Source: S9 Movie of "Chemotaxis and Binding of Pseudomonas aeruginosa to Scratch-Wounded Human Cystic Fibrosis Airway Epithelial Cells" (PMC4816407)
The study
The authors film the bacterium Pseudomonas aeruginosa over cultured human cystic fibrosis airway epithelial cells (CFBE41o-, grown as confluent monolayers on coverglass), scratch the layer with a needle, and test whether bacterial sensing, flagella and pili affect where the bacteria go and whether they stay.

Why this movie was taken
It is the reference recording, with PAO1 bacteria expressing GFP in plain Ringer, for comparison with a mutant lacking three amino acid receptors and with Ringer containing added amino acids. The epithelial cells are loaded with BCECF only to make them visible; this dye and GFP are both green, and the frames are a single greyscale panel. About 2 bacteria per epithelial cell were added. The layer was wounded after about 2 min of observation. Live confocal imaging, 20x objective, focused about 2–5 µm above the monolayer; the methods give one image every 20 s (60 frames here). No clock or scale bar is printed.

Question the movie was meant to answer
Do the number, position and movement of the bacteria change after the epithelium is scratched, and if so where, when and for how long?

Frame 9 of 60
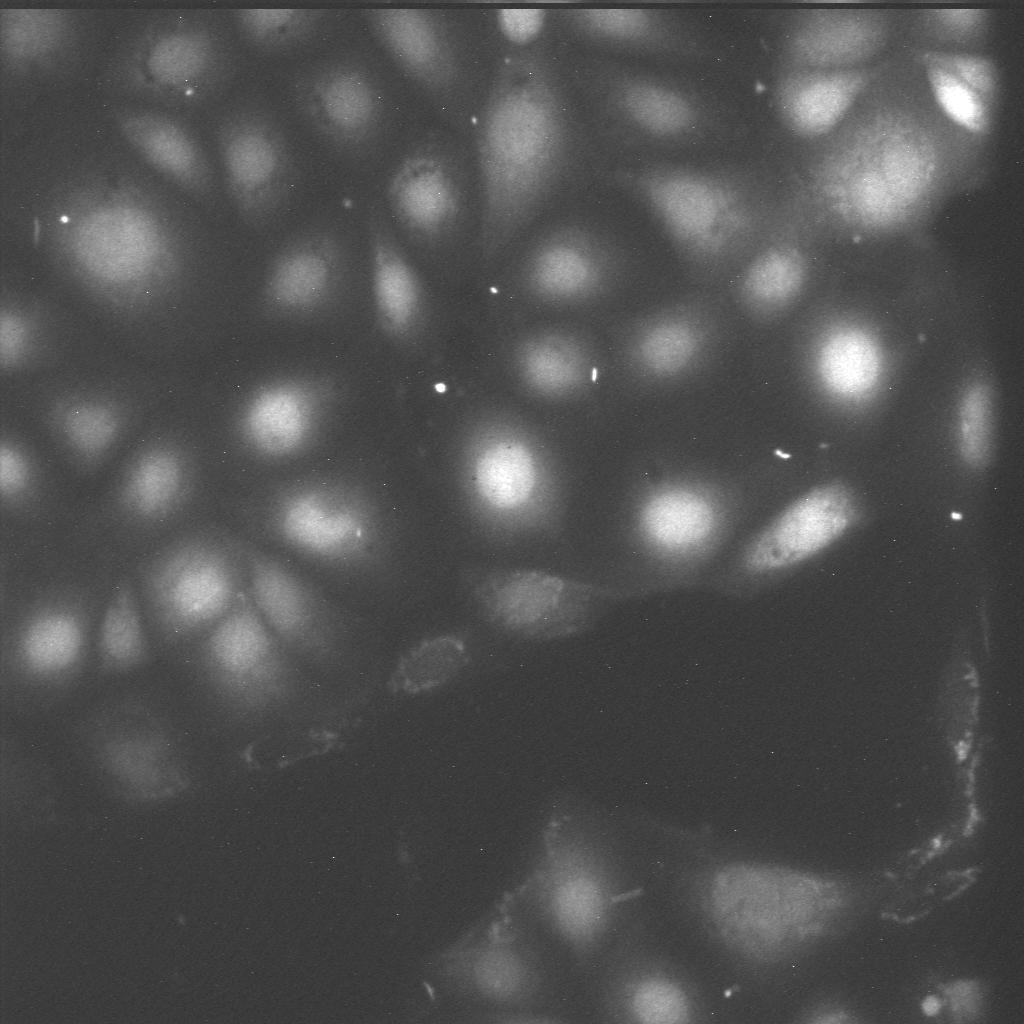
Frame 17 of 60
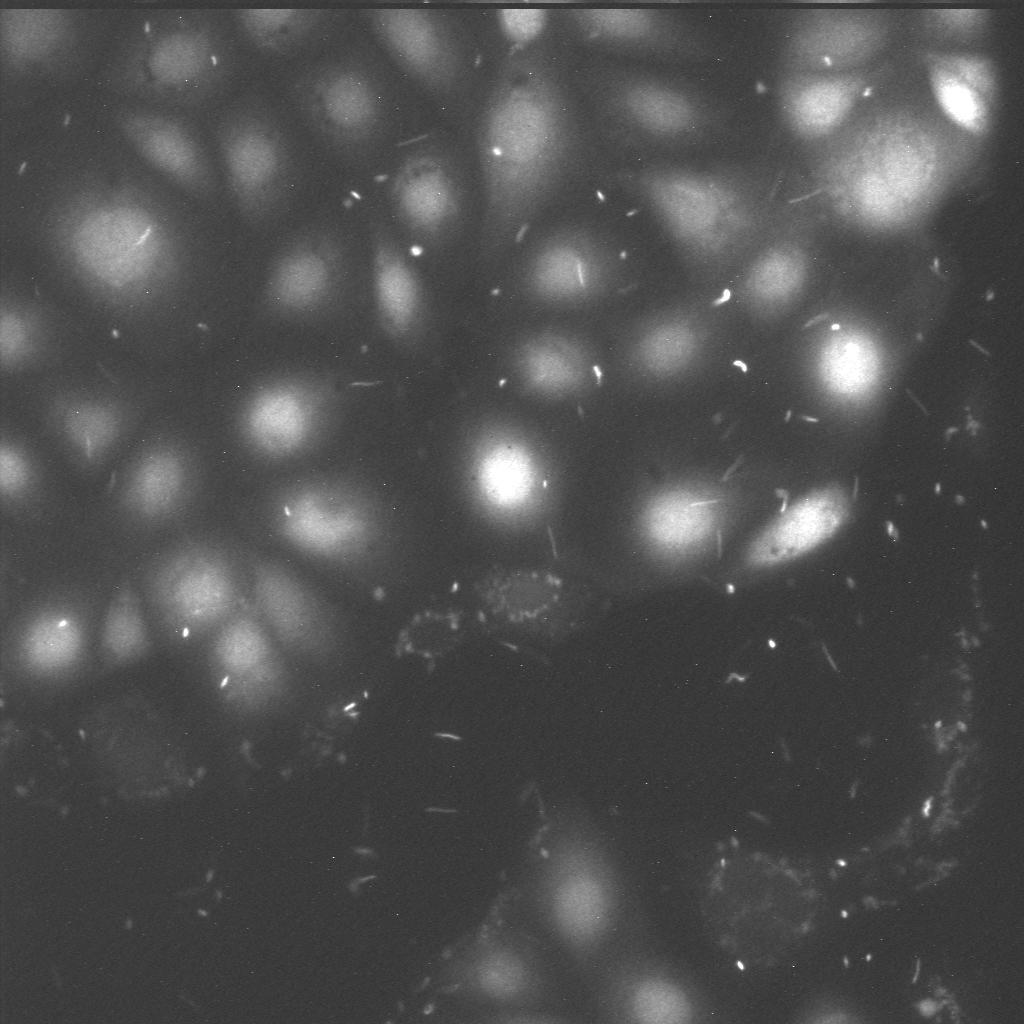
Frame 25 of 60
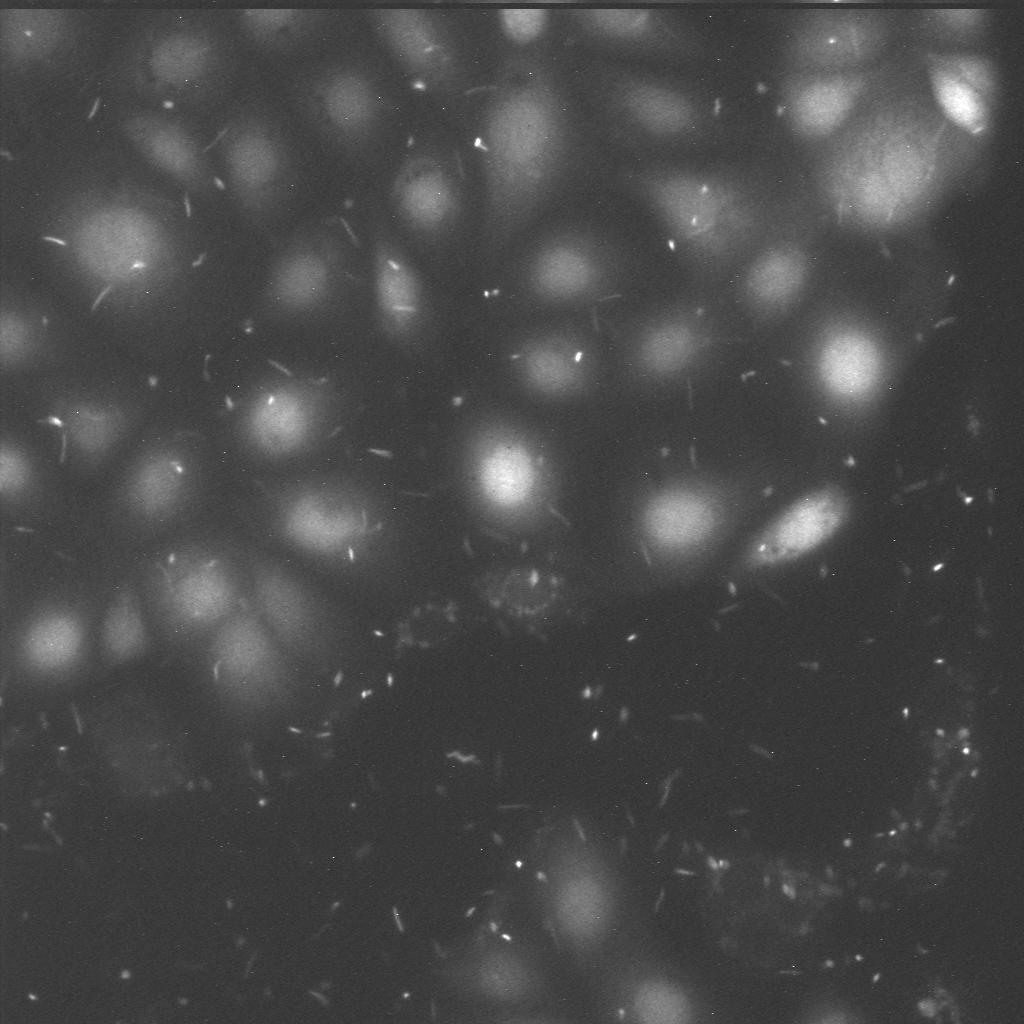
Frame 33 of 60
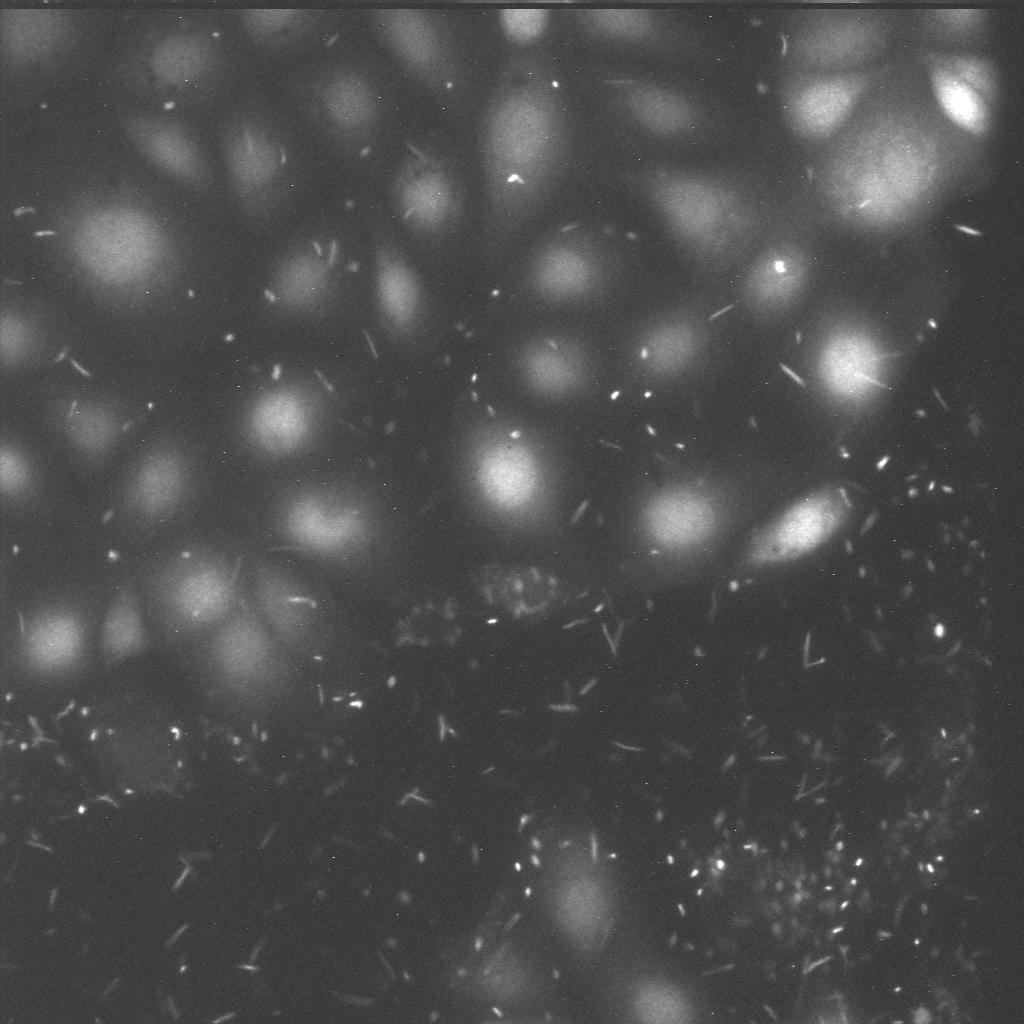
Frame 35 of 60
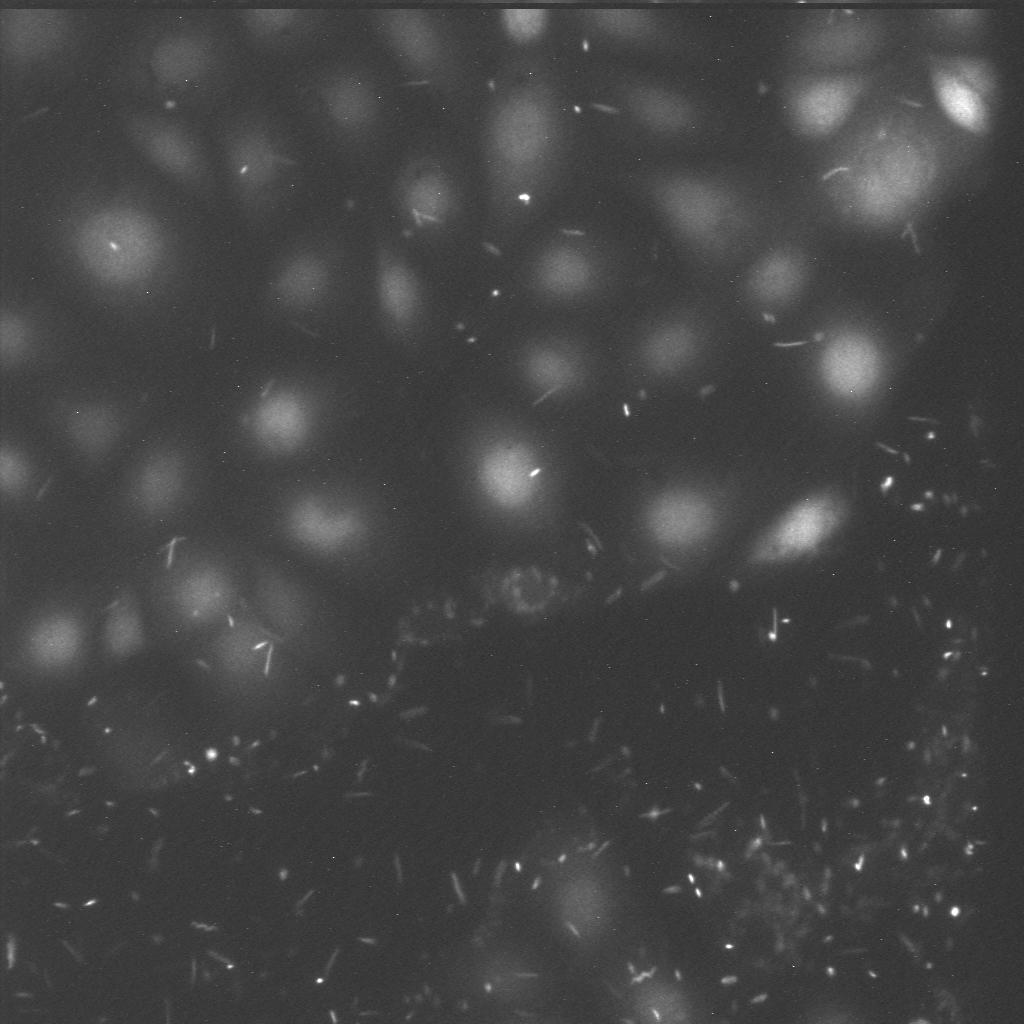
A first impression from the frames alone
Dense build-up on one dead cell starts minutes after that cell has emptied. Frames: the large lower cell is half-faded at frame 9 and a granular ghost by frames 11-12. It carries few bacteria until about frames 24-26, then fills to dozens by frames 31-36. The two central ghosts, also granular by frames 9-11, gain few. Established: a small dye and small solutes leave a ruptured cell quickly. Inference: a burst of small solute alone should draw bacteria soonest and fade first, so the 5-6 min lag suggests something slower, such as protein or nucleic acid breakdown products, a newly exposed sticky surface after the ghost collapses, or bacteria that condition the site for others.

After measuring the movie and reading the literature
Late bacterial crowd over one dead cell
In one movie, swimming bacteria crowded over one large burst cell six to nine minutes after a scratch, long after its dye had gone, but swimmers over the bare glass around it rose at the same time, so the delay is not special to the dead cell.

The test that this claim most needs came out largely against it. The reader saw a large burst cell that emptied at once but filled with bacteria only minutes later, and inferred a slower attractant, stickiness or bacterial conditioning. If so, the cell should lag its surroundings. It does not, measurably: all 8 equal-sized discs of bare glass rise in the same window, and the cell's fold rise exceeds theirs with confidence in only 3 of 8, or 1 of 8 without static subtraction; none of the three nearest differs.

The observation itself holds, for 1 of 4 dead cells measured. Its dye relative to intact cells halves in the wounding frame and is at about 10% by frame 20. Bacteria over it average 6.6 in frames 13-22, double by frame 29 and reach 25 in frames 31-36, some seven to nine minutes after the scratch. Uncorrected for static texture the rise is 2.1-fold rather than 3.8-fold. Focus and flicker do not explain it. The two central dead cells hold few bacteria by eye, but their granules defeat automatic counting.

What remains local is density: 3.5 times that of distant glass at the peak, falling outward. The later ratio of 7 is mostly glass emptying first. At the peak, a fifth of spots stay put for 20 s, little above glass, so most bacteria are moving; persistence above glass in every window leaves room for some sticking.

Other movies do not give a rule. Sites half-fill later than glass at 3 of 5 places in S6 and 1 of 3 in S7, where cells fill within 40-80 s. The receptor-mutant and tryptone movies show no comparable crowd by eye, though bacteria are few and dim in the former.

The paper already explains swarming by amino acids leaking from damaged cells. Its Fig 6D, for this movie and over glass, is low until about 6.7 min and peaks at about 8.4 min, later than the stated 2-5 min and than S6 and S7 in Fig 4. So the delay belongs to this recording, not to that cell. Crowding on dead cells is known too (PMC5158079).

Seen: a late, moving crowd, densest over one dead cell, shared with nearby glass. Untested: its source and chemistry. Slow leakage from this cell remains possible, since slow supply alone does not account for the local density, but nothing here points to proteins, nucleic acids or conditioning.

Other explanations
(a) Prolonged or second local leak of amino acids from this cell or the adjacent edge: about 30%. For: radial cloud centred there, ratio 1.6-1.9 to 3.5, late decay. Against: dye at its floor by about frame 20 with no second loss; fold not distinguishable from the three nearby glass discs; no visible neighbour bursts at frames 24-30. A spherical debris object near x 930, y 1005 fades through frames 27-35, so a different local source is possible. (b) Slow macromolecular breakdown products: about 8%; no test here can separate it from (a). (c) Newly sticky surface: about 7%. For: persistence is above glass in every window (0.33 against 0.14 in frames 27-33; 0.45 against 0.34 late), although cell granules inflate it and static subtraction hides stuck bacteria. Against: low persistence at the peak, same rise over glass, dispersal. (d) Bacteria conditioning the site: about 3%, untested. (e) Focus, display or detector artefact as the whole effect: about 2%; the size of the rise, though, depends on static subtraction (3.8- against 2.1-fold).

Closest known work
PMC4816407 (source, opened): same movie, transient chemotaxis to leaky cells, later immobilization; no per-cell time course. PMC5158079 (passages opened): P. aeruginosa aggregates on apoptotic and necrotic cells, recruited from free swimmers, in minutes; different cells and no lag after rupture. Left as new: only the timing and density over one large dead cell in one movie. PMC4223071 and PMC8875649: abstracts only. The source's ref 26 (swarming to killed macrophages) was not found or opened.

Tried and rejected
Low-threshold counts: dominated by host texture and noise. Automatic counts on the central ghosts and right edge: dominated by granules. An earlier draft took the rising ghost/far-glass ratio as evidence for a local lasting source; the 8-disc test weakens this and I lowered it. Ratio curves in S6 and S7: clear growth from the start through build-up at 1 of 7 sites (S6 botR), elsewhere flat or falling first, then rising as glass empties. Late brightening of S6/S7 nuclei contaminates late counts. Tests the claim needs and that cannot be run here: single-cell lysis repeats, DNase or protease inhibitors, receptor or pilus mutants over matched ghosts, view outside the field. S14 (pilus mutant) was not opened. Searches on marine lysis and macrophage swarming found nothing useful.

